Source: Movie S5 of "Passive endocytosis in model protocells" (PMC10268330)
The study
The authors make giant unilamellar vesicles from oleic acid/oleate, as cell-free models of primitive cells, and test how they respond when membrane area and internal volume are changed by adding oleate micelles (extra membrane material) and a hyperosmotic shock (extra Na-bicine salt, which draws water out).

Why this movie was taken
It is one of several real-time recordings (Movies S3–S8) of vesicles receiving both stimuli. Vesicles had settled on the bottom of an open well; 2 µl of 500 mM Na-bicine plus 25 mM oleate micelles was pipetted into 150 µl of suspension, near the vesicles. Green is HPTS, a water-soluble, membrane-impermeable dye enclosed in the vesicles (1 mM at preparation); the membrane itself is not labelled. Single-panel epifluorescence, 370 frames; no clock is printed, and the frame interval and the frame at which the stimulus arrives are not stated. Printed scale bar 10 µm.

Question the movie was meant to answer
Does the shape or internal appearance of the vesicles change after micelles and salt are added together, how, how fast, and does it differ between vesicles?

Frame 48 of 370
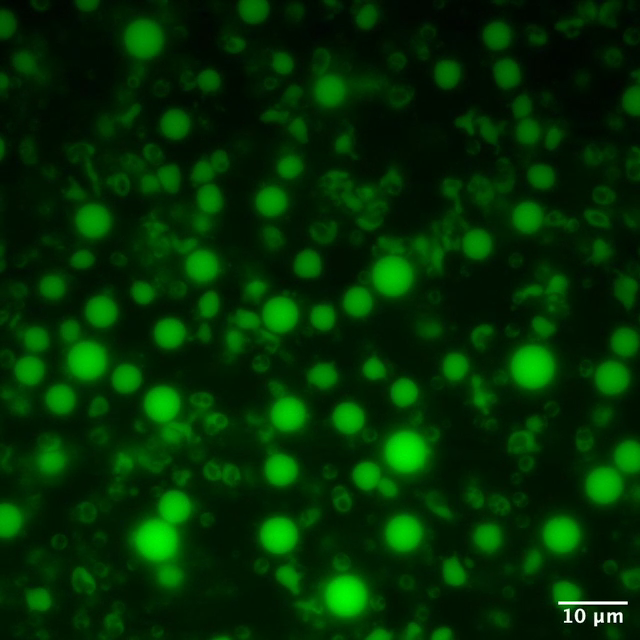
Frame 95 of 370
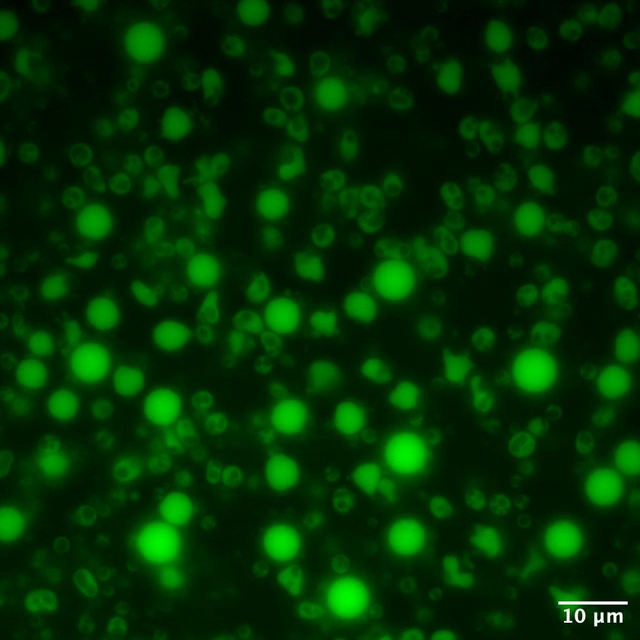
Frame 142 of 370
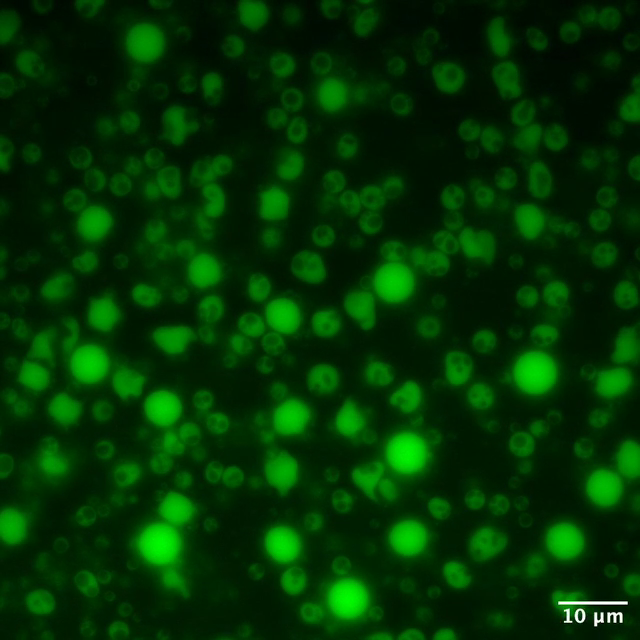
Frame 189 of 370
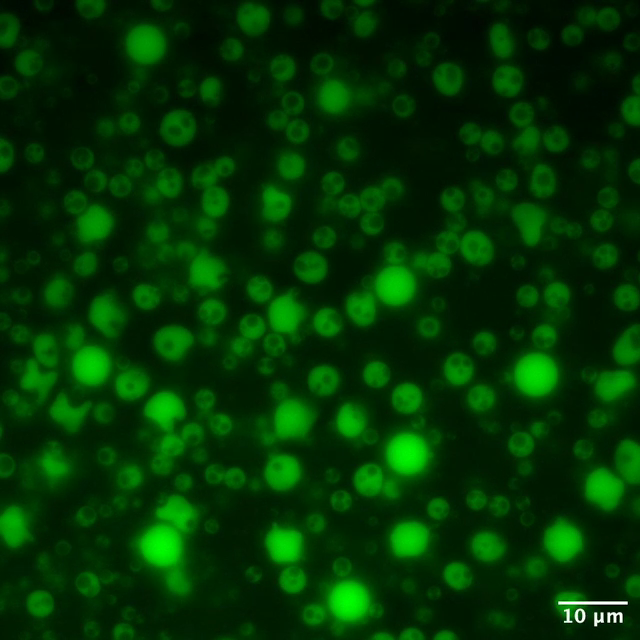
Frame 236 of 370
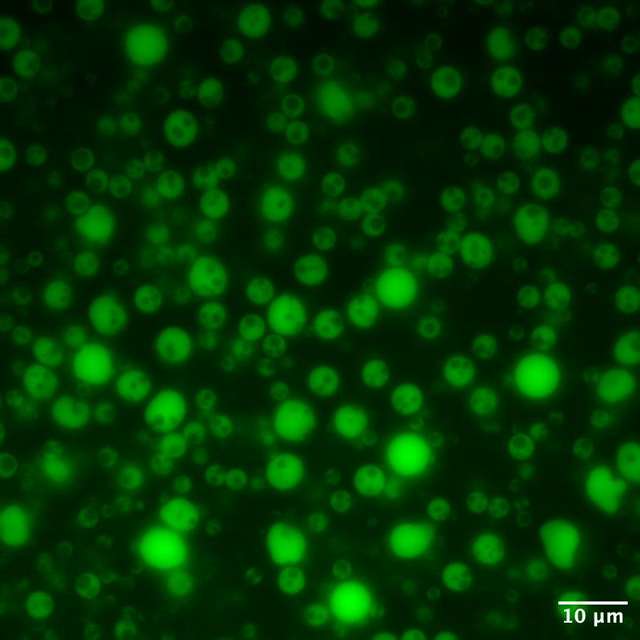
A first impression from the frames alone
Deformation starts in order of size, and the delay seems to grow faster than diameter. Seen: vesicles of about 2-3 µm are deforming by frame 48, those of 3-4.5 µm by frame 95, those of 4-5 µm between frames 142 and 189, and some near 6 µm only at about frames 245-283. A 2.4-fold range in diameter thus spans roughly a sixfold range in onset, counted from frame 1. Known: fast osmotic equilibration gives a size-independent fractional volume loss, and micelle uptake at constant flux per area gives a size-independent fractional area gain. Neither alone gives this order. Inference: uptake limited by diffusion to each vesicle, or permeation-limited volume loss, would give a delay roughly proportional to radius. A steeper dependence would point to something extra, such as a size-dependent instability threshold, local micelle depletion or rising dose. The unknown stimulus time makes the exponent uncertain: a stimulus before frame 1 flattens it and one after frame 1 steepens it.

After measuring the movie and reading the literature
Small protocells fold first, large ones later
In one movie of fatty-acid vesicles given salt and soap-like micelles, small vesicles crumple before large ones in almost every pair compared, but the delay need not grow faster than the diameter and the order was clear in only one of five other movies.

What could not be tested comes first. No movie has salt alone or micelles alone, no tracer marks arrival and no frame interval is given, so the cause of the size order is inferred. Two other movies, S6 (rho -0.35, 23 vesicles) and S3 (rho 0.13, 35), did not show the order. I did not check those tracks by eye, and many outlines there were not round at the start.

The observation in S5 itself is sound. I followed the outlines of vesicles that were round in frame 1. Many buckle, pass through a maximum of distortion and round up again, often with dark internal compartments. Among 43 usable vesicles of 2.9-6.0 µm, the smaller one peaked first in 560 of 583 pairs differing by more than 0.5 µm; rho is 0.90, about 70 frames per micrometre. Without filters, rho falls to 0.62 over 54 tracks. Position explains 7% of the variance alone. Blur does not create the order: synthetic vesicles sharing one time course came out simultaneous. Near 6 µm only one tracked vesicle clearly deformed.

S8 repeats it (139 of 148 pairs under cuts chosen after seeing the data; 192 of 250 without a size limit). S7 agrees but has three vesicles. S4 depends on the cut: rho 0.60 above 2.5 µm, -0.12 over all sizes, although in one crop small vesicles already hold buds at frame 1 while larger ones deform later.

The steep delay depends on the zero of time. Counted from frame 1 the exponent is about 2 at peak and 2.6 at early rise; with arrival 150 frames earlier it is about 1, nearly as good at peak and slightly worse for early rise. Small vesicles already changed in frame 1 favour early arrival. A rise-and-fall comparison gives an exponent of 0.72 (0.21-1.33), but rests on an assumption that the weak growth of deformation width partly contradicts. A steeper law is not excluded.

A delay proportional to radius is what membrane-limited water loss or diffusion-limited micelle uptake predicts. PMC6976812 states that radius slows osmotic relaxation as lower permeability does. Equilibrium bending would favour large vesicles (PMC8785185).

The paper relates outcome to dose and pipette proximity; I found no timing against size in the text, Figs 1, 2 and 5, or the SI pages read. I take this as an unreported but expected regularity, shown in S5 and S8 only.

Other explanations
1. Blur in thick vesicles: against by synthetic control and peak times; 0.03.
2. Stimulus front crossing the field: position alone R2 0.07 in S5 and 0.09 in S8; with size 0.85 and 0.77; 0.03.
3. Steeper-than-linear law (size-dependent threshold or instability): not excluded. For it: 20%-rise and pixel-shift times curve upward, width changes little with size. Against: needs arrival near frame 1, while small vesicles have already changed by then; S8 exponent counted from frame 0 is 1.2 at peak, 1.7 at 20% rise. PMC8785185 finds larger vesicles deform more at equilibrium, the opposite direction. 0.14.
4. Rising dose or local micelle depletion setting the order with size: not excluded; background rises steadily (10th percentile 16 to 26), which could be dye leak or dose. 0.1 as main cause, more as contributor.
5. More lamellae in larger vesicles: cannot be tested, membrane unlabelled; 0.1.

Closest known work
Nearest: PMC6976812 (opened in passages), a model of vesicle shrinkage after osmotic upshift in which larger radius slows relaxation as lower permeability does. Same: surface-to-volume kinetics. Differs: about 100 nm vesicles, no micelles, no shape change. Left as new: the size-ordered timing of folding in single micrometre fatty-acid vesicles, in S5 and S8.
PMC10859933 (passages): hyperosmotic invagination of phospholipid GUVs, bud number against parent radius; no time-versus-size result seen.
PMC8785185 (passages): larger GUVs more deformed at quasi-equilibrium; says time to equilibrium depends on size; no micelles.
PMC9224789 (review, keyword passages): no size-ordered onset in the passages shown.
Boroske et al. 1981 on giant-vesicle shrinkage: recalled only, not returned by the search.

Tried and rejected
Raw circularity thresholds below 2.9 µm (vesicles already deformed at frame 1). Vesicle 9 excluded (contour jump at about frames 95-175 looks like merging with a neighbour). Brightness as dose clock: plateau-minus-background ratio mostly 0.83-1.05, not informative. Two-clock arrival estimate: wide in S5, undetermined in S8. First S3/S6 run failed from a tracking bug and was repeated. Frame-difference spikes about every 30 frames look like video key frames. Claim that the order repeats in 3 of 5 movies: withdrawn after measuring S3 and S6.

